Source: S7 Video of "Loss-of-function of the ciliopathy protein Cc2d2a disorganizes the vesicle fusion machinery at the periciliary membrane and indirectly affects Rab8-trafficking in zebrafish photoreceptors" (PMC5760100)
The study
The authors use live imaging and electron microscopy in zebrafish larvae to study Rab8, a small GTPase linked to vesicle transport, in photoreceptors, and compare wild-type fish with fish lacking Cc2d2a, a protein of the transition zone at the base of the cilium.

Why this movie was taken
It is the cc2d2a-/- counterpart of a wild-type movie of the same marker. A living, anaesthetised 5-day-old larva in agarose expresses mCherry-tagged Rab8a in rods under the rhodopsin promoter; the grey signal is mCherry-Rab8a. Single panel, single focal plane, spinning disk microscope, 60x objective. The labels IS (inner segments) and S (synapse) mark levels of the rod layer, with the synapse side towards the bottom. The black corners appear to come from rotating the image. Acquired at 1 frame per second, played at 15 frames per second; recordings lasted 10 min, but how much is shown here is unsure. No clock or scale bar is visible in the frames seen.

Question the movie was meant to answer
How is mCherry-Rab8a distributed in rods without Cc2d2a, and how, if at all, does the signal move over time?

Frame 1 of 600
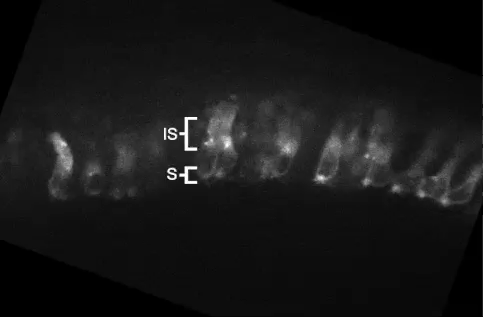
Rods are polarised cells in which the inner segment makes proteins, the outer segment on a modified cilium captures light, and the synapse at the opposite end signals to the inner retina. Rhodopsin leaves the Golgi on carriers that must reach the ciliary base and fuse there. Rab8, which cycles between a GDP-bound cytosolic form and a GTP-bound membrane form, has been linked to that last step in other work. Cc2d2a sits in the transition zone, so its loss could leave Rab8 carriers without an organised destination. The movie tests whether Rab8 still gathers and travels in these mutant rods.

At the start, mCherry-Rab8a fills much of the inner segment as a diffuse haze, probably a cytosolic pool plus unresolved vesicles. It is concentrated in bright patches at the inner segment's base, just above the nucleus, where Golgi or post-Golgi membranes would be expected. The nuclei exclude it, appearing as dark ovals rimmed by thin cytoplasm that links inner segment to synapse. Several rods also hold bright Rab8a at the synaptic end. Expression and depth in the focal plane differ between rods, so brightness cannot be compared directly. No cilium marker is present, and one frame cannot show whether any patch is moving.

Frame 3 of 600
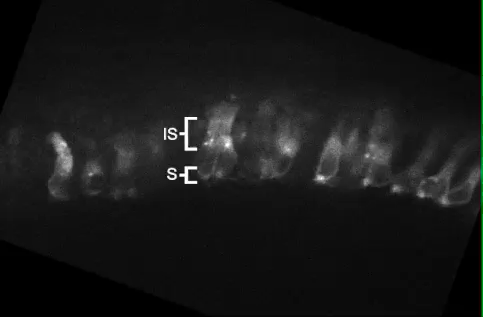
Over these two seconds, the mutant rods keep Rab8a in the same places: patches at the inner segment base and at the synaptic end persist. Freely diffusing protein would be expected to spread out of such small spots within this time, so the patches are probably Rab8a held on membranes, although individual molecules could still be exchanging with the cytosol.

In the bracketed rods, one basal patch is made of at least three small puncta, present in both frames and unmoved between them, as would fit a cluster of vesicles or Golgi-derived membranes rather than a single body. The neighbouring patch is larger and brighter and does not resolve. In a rod farther along the row, a bright punctum has a dimmer companion beside it, and both also stay put.

No punctum can be followed travelling toward the ciliary end or the synapse. Motor-driven carriers in other cells often cover about a micrometre per second, but two seconds is too short to call Rab8a immobile here, and carriers hidden in the haze would be missed.

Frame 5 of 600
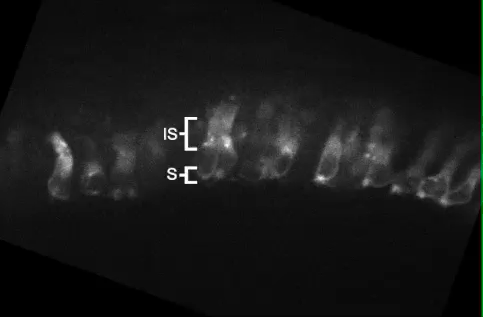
The mutant rods still hold Rab8a in the same basal patches and synaptic spots, with no sign of net transfer between them over these two seconds. In the bracketed rods, the small puncta of one basal patch stay separate and keep their places, only a little fainter than before. Most rods farther along keep nearly the same sharpness, so the fading is slight and local: a small change of depth or of Rab8a on those membranes would look alike.

In one rod near the edge of the row, the Rab8a patch looks like a short, slanted band capping the nucleus rather than a round spot. That shape would suit Golgi or a string of post-Golgi membranes, but without a Golgi marker this is a guess.

No punctum can be followed through the inner segment toward the ciliary end. In the rod farther along, the bright punctum and its dim companion have both stayed in place since the start.

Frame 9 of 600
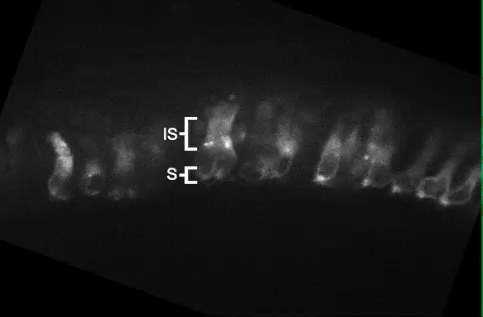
Rab8a membranes make their first small moves in the mutant rods, while the main stations hold. In the bracketed rods, one punctum of the basal cluster slides toward the nucleus by about a sixth of a nuclear length in four seconds, until it lies level with its neighbour as a compact pair. A fainter one just apical to it shifts the same way. The neighbouring punctum and the large patch beside it do not move, so the cluster is being rearranged rather than the tissue shifting.

In the rod farther along, the dim punctum also begins to slip toward the synapse, while its bright companion stays put. Both shifts are short and could be motor pulls or jostling of tethered vesicles.

A small Rab8a spot beyond the apical end of the bracketed inner segments holds its position. It could lie near a ciliary base or belong to a neighbouring process; without a cilium marker, its identity is open. It argues against calling the apical side empty of Rab8a, but no punctum can be traced travelling to it. Synaptic spots and inner segment haze are unchanged.

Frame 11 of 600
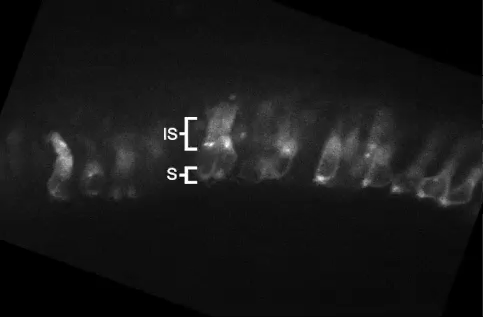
One rod now sends a Rab8a punctum toward its synapse. In the rod farther along the row, the dim punctum that had begun to slip basally slides on another sixth of a nuclear length in two seconds, entering the thin cytoplasm beside the nucleus that links inner segment to synapse. Its bright companion and the spot just apical to it do not move, so the cell is not drifting. The steady direction and pace suit a carrier on a microtubule, but the motor is not visible.

The synaptic spots along the row are steady. Antibody staining in control zebrafish also finds endogenous Rab8a concentrated at photoreceptor synapses (PMC4617701), so this pool need not come from overexpression; its function is open.

Elsewhere the pools hold. In the bracketed rods the compact basal pair stays level, and the spot beside their inner segments remains in place. No punctum runs toward the ciliary end in these two seconds, and the small spot beyond the bracketed rods also stays put.

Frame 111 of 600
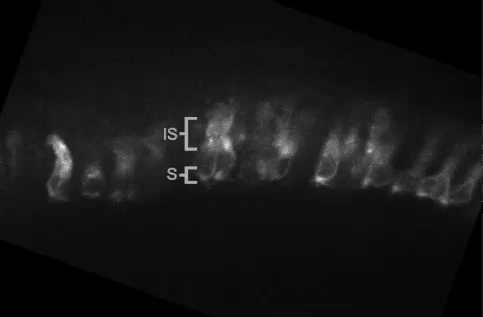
The mutant rods move Rab8a membranes in both directions while the overall layout persists. In the bracketed rods, the compact basal cluster sets off toward the ciliary end at once: it covers about half a nuclear length in eight to ten seconds and opens into puncta strung along the flank of the inner segment, which then hold there, with small shifts, to the end of the interval. The bright patch beside it does not move, so this is real transport, over a short range. Near 1:05 a fainter punctum climbs about a third of a nuclear length in the process between the two nuclei.

In the rod farther along, the dim punctum finishes its run toward the synapse within about six seconds and is lost just above the synaptic spot. It may have joined that pool or left focus. Its bright companion stays throughout and barely moves in the last ten seconds, as a tethered membrane would.

The synaptic spots and most basal patches persist, which strengthens the case for anchored pools, though molecules may still turn over within them. The small spot beyond the bracketed inner segments fades, so it may have left focus, moved or dispersed.

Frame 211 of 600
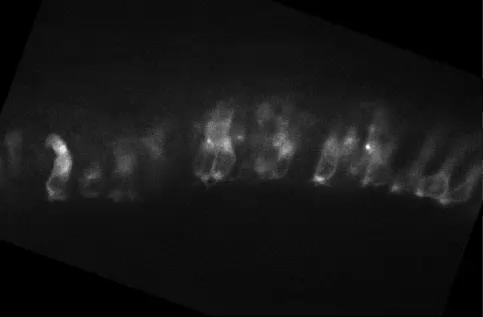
Rab8a membranes keep making short moves inside a stable layout. In the rod farther along, the bright punctum stays put for about a minute, then moves toward the ciliary end by about a third of a nuclear length in roughly ten seconds, near 3:00. It holds there while growing brighter, and in the last few seconds starts back toward the nucleus. It may be a compartment gathering Rab8a membranes that is tethered for a while and then released to motors, or it may partly be coming into better focus. It stops well short of the cell's apical end, where a small, steady Rab8a spot has become visible.

In the bracketed rods, the puncta scattered along the flank give way near 3:00 to a single compact one, the more apical material probably drawing down to join it. It lies close to, but slightly apical to, the cluster's first position. The cytoplasm around both nuclei is clearer than before, which suggests a small lasting drift of the optical section.

Basal patches, synaptic spots and haze persist, and the spot beside the bracketed inner segments also holds its place.

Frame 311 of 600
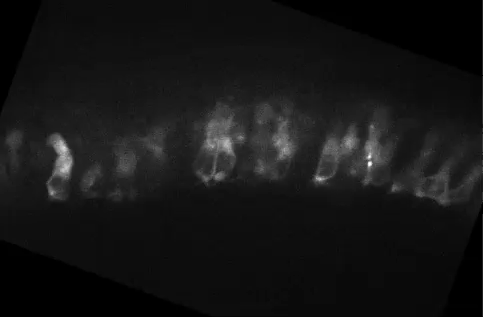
The mutant rods can carry Rab8a membranes back and forth along the cell axis. In the rod farther along, the bright punctum runs toward the synapse right after the last note, covering about one nuclear length in 30 seconds and passing beside the nucleus. Near 4:02 it reverses and returns toward the ciliary end over about 30 seconds, back to the inner segment base. The synaptic spots and the apical spot of the same rod hold still, so neither drift nor focus explains the trip.

In the final ten seconds the signal draws out along the axis and resolves into two puncta. The lower one advances about a third of a nuclear length toward the synapse in five seconds and then stops, while a dimmer one lags behind. A compartment may have stretched and divided, or two overlapping vesicles parted. Photoreceptor microtubules are generally thought to have their minus ends toward the ciliary base, so kinesin and dynein pulling in turn would fit, but the motors are a guess.

In the bracketed rods, a compact punctum shifts basally near 3:38, waits about a minute, then moves slightly apically and fades. The broad layout persists.

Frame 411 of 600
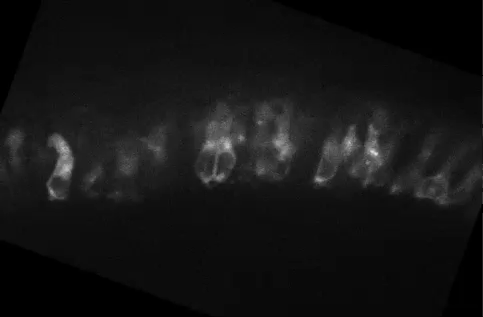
One mutant rod sends Rab8a to its synaptic end and brings other Rab8a back. Within five seconds of the last note the lower punctum reverses and rejoins its partner. The pair then parts again: one punctum stays at the inner segment base while the other runs about half a nuclear length toward the synapse in eight seconds and disappears beside the synaptic spot, near 5:26. The synaptic spot does not brighten, so delivery is possible but unproven; it may have left focus.

The remaining punctum crosses toward the cell's other flank and moves basally past the nucleus until about 6:22, then turns and returns toward the ciliary end, covering about four fifths of a nuclear length in 18 seconds. By the end it sits again above the nucleus, with a dim punctum below.

In the last ten seconds a companion leaves this patch, dips along the nuclear flank and returns within about five seconds, so the slanted band is two puncta lying side by side rather than one flexible membrane.

In the formerly bracketed rods, Rab8a still caps both nuclei and the synaptic spots persist, as does the spot beside their inner segments.

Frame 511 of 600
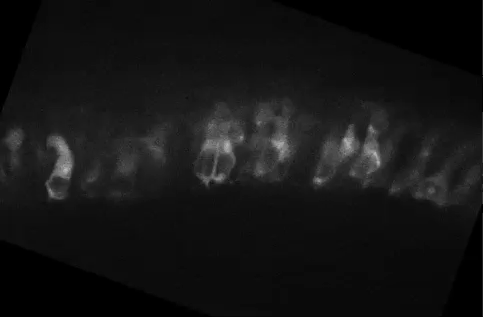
Rab8a keeps shuttling along the axis of the same mutant rod. Its main punctum turns toward the synapse and back repeatedly, reaching its basal limit near 7:26 and 7:57 and its apical limit near 7:10, 7:39 and 8:13, each leg covering about half to two thirds of a nuclear length in 10 to 20 seconds. It never reaches the small spot at the rod's narrow apical end, which holds its place and grows clearer and may lie near the ciliary base.

Meanwhile a curved band appears along one flank of the nuclear profile from about 7:26 and stays there. It could be Golgi-associated membrane, a row of vesicles around the nucleus, or cytoplasm between nucleus and plasma membrane coming into focus. In the last ten seconds the main punctum descends into the band's apical end, so the band is partly a moving punctum joined to a fixed one.

The dim punctum slips about half a nuclear length toward the synaptic side over about a minute and is then lost.

The synaptic spot of a neighbouring rod and those of the formerly bracketed rods persist, as do the latter's basal pools. Mutant rods therefore combine steady pools with active two-way transport.

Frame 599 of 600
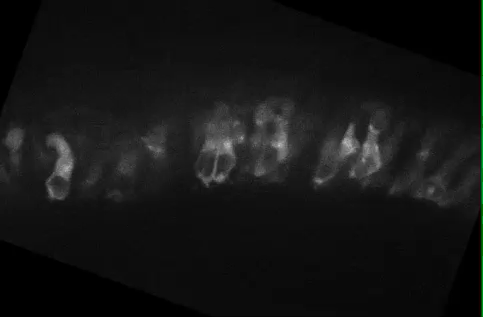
The mutant rod keeps moving Rab8a to the end of the movie. The main punctum runs down the nuclear flank until about 8:44 and then reverses: within some 15 seconds one punctum has climbed the flank and another the inner segment, and faint signal rises again near 9:19. Even then it stops about half a nuclear length short of the rod's steady apical spot, so nothing is seen reaching that spot.

A small punctum appears on the synaptic side of the nucleus near 8:45, stays about 45 seconds, then climbs along the nucleus and merges with brighter signal. Another slides basally along the nuclear edge near 9:42 and is lost. In the last fifteen seconds a punctum descends from the inner segment base to the apical edge of the nucleus and rests there, still visible at the end.

With the bright puncta off the flank, the curved band is only a thin rim around the nucleus. In the formerly bracketed rods, the basal pool is softer and the synaptic spots remain.

Across the movie, Rab8a puncta in this rod run both toward the synapse and toward the ciliary end, though none is seen to arrive at an identified cilium. Whether losing Cc2d2a changes this can only be judged against wild-type rods.

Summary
Rods send rhodopsin carriers from Golgi membranes to the ciliary base, and other work links Rab8 to their delivery. In these cc2d2a-/- rods, mCherry-Rab8a forms an inner segment haze, patches above the nucleus and spots at the synapse. This layout persists for about 10 min, if each frame is one second. Much of this Rab8a is probably on anchored membranes, although molecules may exchange with cytosol.

Within that layout, some Rab8a puncta move. In the bracketed rods, a basal cluster travels about half a nuclear length toward the ciliary end near 0:12-0:20 and opens into puncta that gather again by about 3:00. In a rod farther along, a dim punctum runs to just above the synaptic spot by about 0:17. From 3:30 a brighter one shuttles repeatedly: toward the synapse until 4:02 and back, parting near 5:10, with one piece running to the synaptic spot and vanishing near 5:26, then basally until 6:22 and back again, and several more round trips after that. The optical section drifts slowly over minutes, but fixed spots in the same rod show that these trips are real.

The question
The movie largely answers it for these rods. Distribution is clear: haze, basal inner segment patches and synaptic spots (frames 1, 111, 411 and 599), with small steady apical spots. Movement is clear too: most pools hold still, while a few puncta shuttle along the apico-basal axis, both toward the synapse (frames 209-241, 317-325, 346-382) and toward the ciliary end (242-269, 382-400, 525-538). None is seen to reach an identified ciliary base, and the apical excursions of the most active rod stop about half a nuclear length below its apical spot. Losing Cc2d2a therefore does not abolish Rab8a transport. In the wild-type movie of the same marker, puncta shuttle in several rods at once, whereas strong shuttling here is confined to one rod, with shorter runs in the bracketed rods. One movie each, with different expression and focus, cannot prove a difference, but an earlier report found the punctate Rab8 pattern disrupted without Cc2d2a (PMC3555742).

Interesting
1. Several rods keep Rab8a spots at the synaptic end throughout. Those in rods toward one edge of the row dim steadily to about half or less, while those of the bracketed pair brighten, as focus drift would produce. Endogenous Rab8a is also concentrated at the synapse in control fish (PMC4617701), so the pool is fairly certain; its function is not. Co-label a ribbon or vesicle marker and photobleach the spots.

2. One rod's signal parts into two puncta; the lower reverses within seconds, then a punctum separates again and runs to the synaptic spot (frames 305-326). This could be membrane fission with competing kinesin and dynein, or overlapping vesicles. The movements are certain, the mechanism is a guess. Fast volumetric imaging with a Golgi marker and microtubule disruption would test it.

3. In a rod group beside the bracketed pair, Rab8a outlines a rounded, signal-poor apical space from about frame 250 to the end. It could be packed mitochondria, a vacuole or a gap between rods. Confidence is low because focus drifted. Mitochondrial and membrane markers, or correlative electron microscopy, would distinguish these.

